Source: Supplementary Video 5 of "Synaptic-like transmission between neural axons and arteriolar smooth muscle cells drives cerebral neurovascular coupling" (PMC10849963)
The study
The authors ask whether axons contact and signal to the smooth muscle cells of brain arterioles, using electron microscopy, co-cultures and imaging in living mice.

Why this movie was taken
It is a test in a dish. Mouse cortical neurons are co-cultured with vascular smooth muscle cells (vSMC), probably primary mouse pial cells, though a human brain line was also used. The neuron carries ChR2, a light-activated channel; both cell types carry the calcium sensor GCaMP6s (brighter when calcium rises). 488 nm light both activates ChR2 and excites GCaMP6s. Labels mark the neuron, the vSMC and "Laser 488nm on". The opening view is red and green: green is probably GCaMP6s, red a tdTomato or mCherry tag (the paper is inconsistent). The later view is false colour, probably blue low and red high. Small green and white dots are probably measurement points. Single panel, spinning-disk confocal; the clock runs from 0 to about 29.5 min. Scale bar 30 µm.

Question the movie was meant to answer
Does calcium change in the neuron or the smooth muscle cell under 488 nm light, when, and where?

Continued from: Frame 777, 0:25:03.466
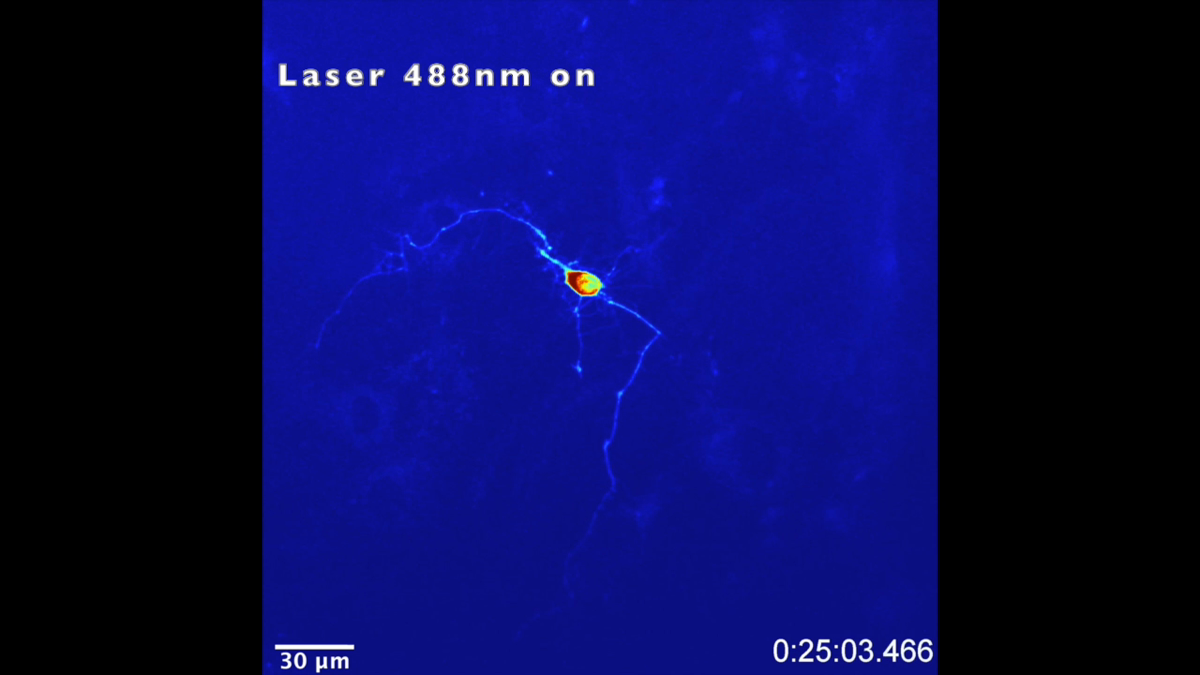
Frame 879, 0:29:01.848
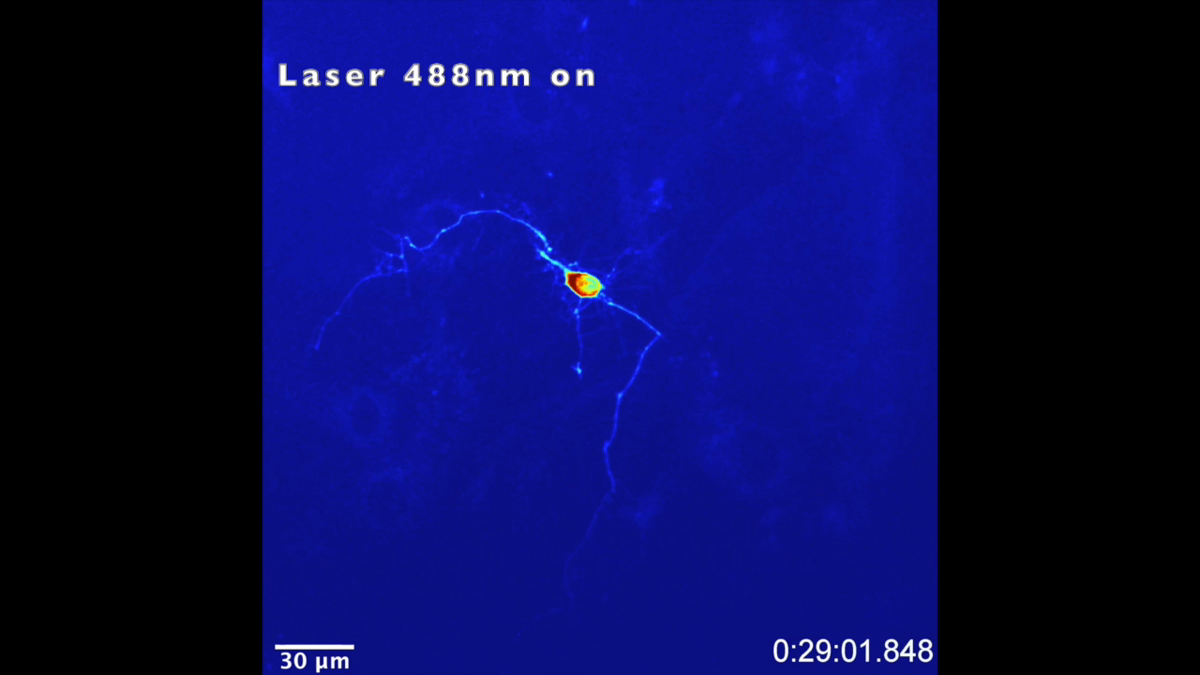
The labelled muscle cell keeps firing often while the neuron sits on its highest calcium plateau. A strong patch flashes near the cell's upper end at 25:14. The largest event of the interval begins about 50 µm from the bend at 26:37 as a compact spot, broadens to cover roughly 700 µm² by 26:45 and fades over the next 25 s, while the rest of the cell stays dark; a smaller patch lights nearby at about 26:45. At 27:41 a patch brightens along the near margin, about 33 µm from the bend, and fades over the next 10 s as another appears about 27 µm from the bend at 27:50. A further strong spot fires at 28:10-28:18, about 29 µm from the bend, close to the earlier 25 µm site. Each probably reflects release from one group of stores that fails to recruit the others.

The soma climbs until about 26:00 and then stays level or falls slightly, so no somatic step precedes these events. Steady ChR2 drive may raise the chance of muscle release, but cumulative light exposure or spontaneous activity could do so too. The neuron's processes stay continuous, without obvious damage after nearly 28 minutes of declared stimulation.

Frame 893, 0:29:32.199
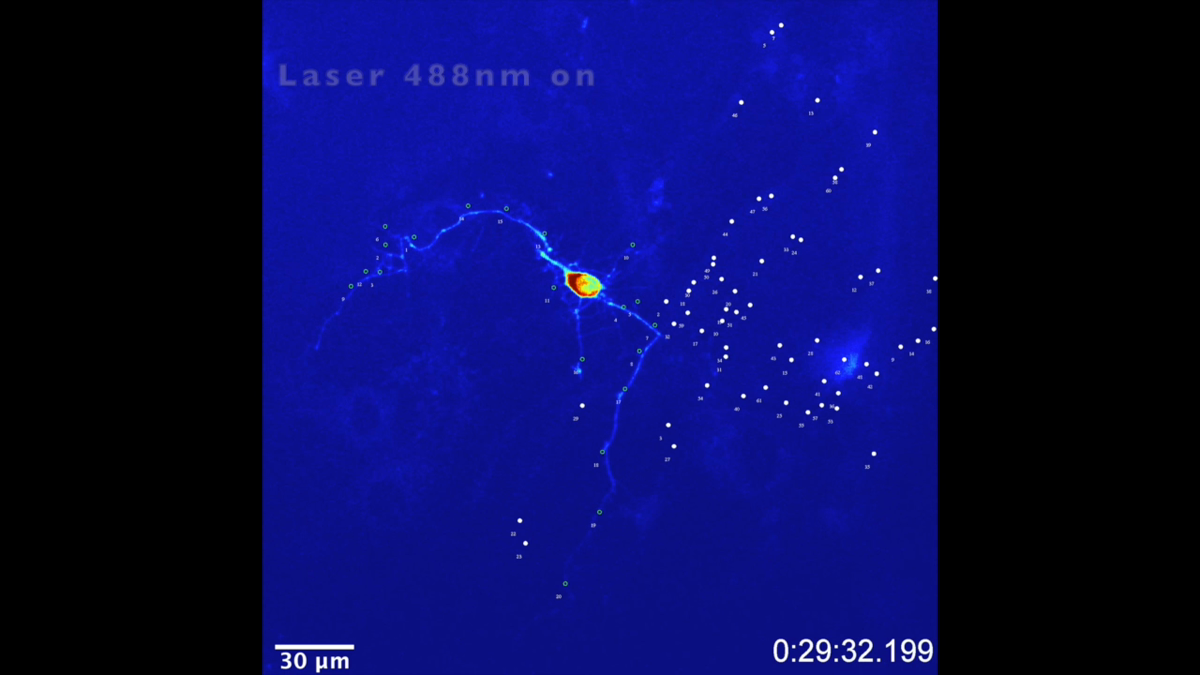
The labelled muscle cell starts another local calcium wave beside its bright central region, about 75 µm from the neurite's bend. A compact patch about 10 µm across, absent at 29:23, appears at 29:27; by 29:32 it has become a diffuse area 25-35 µm across around a brighter core. That growth is at least about 2 µm/s, similar to the earlier wave, and suits regenerative store release.

The soma and neurites do not change beforehand, and no process of this neuron visibly reaches the site, although its bend meets the margin of the same cell. Spontaneous release or diffusible transmitter is therefore as plausible as direct contact. The label fades, but the soma's steady signal suggests that 488 nm imaging, and probably ChR2 drive, continues.

Numbered open circles now follow the neurites, while filled dots, numbered to 62, crowd the muscle territory. The filled dots probably mark calcium events in order: 9 lies where muscle flashed at 5:36, 13 at 10:38, 28 at 19:58, 42 at 26:45, 54 at 28:14 and 62 at the present wave. Read this way, muscle events come about 1.2 per minute up to 10:38, 1.6 per minute up to 19:58, and 3.6 per minute since. The rate rises as the neuron's calcium rises, but the map alone cannot show that the neuron caused it.

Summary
This dish tests whether a neuron can drive calcium in a vascular smooth muscle cell. Light opens neuronal ChR2, which should depolarise the cell and admit calcium; transmitter could then trigger calcium release or entry in muscle. The dTomato tag shows the labelled muscle cell as one broad sheet whose near margin meets the neurite's bend, and most patches lie inside it. At 0:48 a patch brightened along that margin, about 13 µm from the bend; by 0:53 it had spread as a band about 45-50 µm long, and it was gone by 0:57, as expected of a store-driven wave that pumps then cleared.

The neuron stayed nearly flat to about 4 min, then climbed in steps (7:38, 12:29, 16:26, 19:27, 22:04) until its soma signal had about doubled by 26 min. Local neurite transients rode on this (1:30, 5:40, 8:13, 10:06, 10:51), with a somatic one at 13:58. Muscle patches were rare early and frequent late, each regional, usually lasting seconds and up to about half a minute, including 5:36, 19:58, 22:14-22:27, 26:37, 27:41 and 29:27. The neuron kept its form throughout.

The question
Yes, calcium probably changes in both cells, differently. The neuron's rise is slow and stepwise, strongest in the soma (compare 0:53, 13:16 and 29:32), with brief transients confined to single neurites. Refocusing may add to it in some fine processes, but the bend neurite keeps its width while dim neighbours fade, so calcium is the better explanation. The muscle's rises are brief and regional, along the margin at the bend (0:48-0:53, 21:22, 22:14-22:27), farther along it (27:41) and deep in the cell (19:58, 26:37, 29:27). They become more frequent: the numbered final dots, if in time order, give about 1.2 per minute up to 10:38 and 3.6 per minute after 19:58.

The movie does not show that the neuron triggers them. Some events follow or accompany neuronal rises (14:11, 19:49-19:58, 22:04-22:27), but others do not (17:20, 25:14), and across the recording muscle events were not reliably preceded by neurite or somatic rises. The fluorescence does not step when the laser label appears, so the light was probably on already and there is no secure unstimulated baseline. Cumulative light could also raise the rate, and a culture without ChR2 is not shown.

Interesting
1. Muscle activity rises together with the neuron's slow calcium climb, rather than locking to single neuronal transients. Diffusing or accumulating transmitter could set how readily muscle stores release. Cultured human pulmonary artery muscle cells have working NMDA receptors (PMC8050278), and in the companion Supplementary Video 4 glutamate is followed by local patches in a flat muscle cell. I am fairly sure of the rising rate, not its cause. ChR2-negative neurons under the same light, and glutamate-receptor blockers, would test this.

2. Certain places fire again and again: the margin at the bend (0:48, 21:22, 22:14, 22:27), a site about 64 µm away (15:20, 16:26) and one about 25 µm away (22:08, 22:50-23:09). They may be excitable store-release sites, whether or not the neurite contacts them. Recurrence is fairly sure, the mechanism unsure. Blocking IP3 or ryanodine receptors, and then examining the bend by electron microscopy, would test this.

3. Muscle events stayed regional within one large cell, and two spread at about 2-3 µm/s or more, at the slow end of the 2-30 µm/s cited for smooth muscle waves (PMC3567057). Local release might tune muscle without contracting the whole cell. A neighbouring flat cell, by contrast, flashed over most of its body at 10:38 within about 4 s and kept a dim tail for some three minutes. Faster imaging and traction-force measurement would show whether local events produce force.

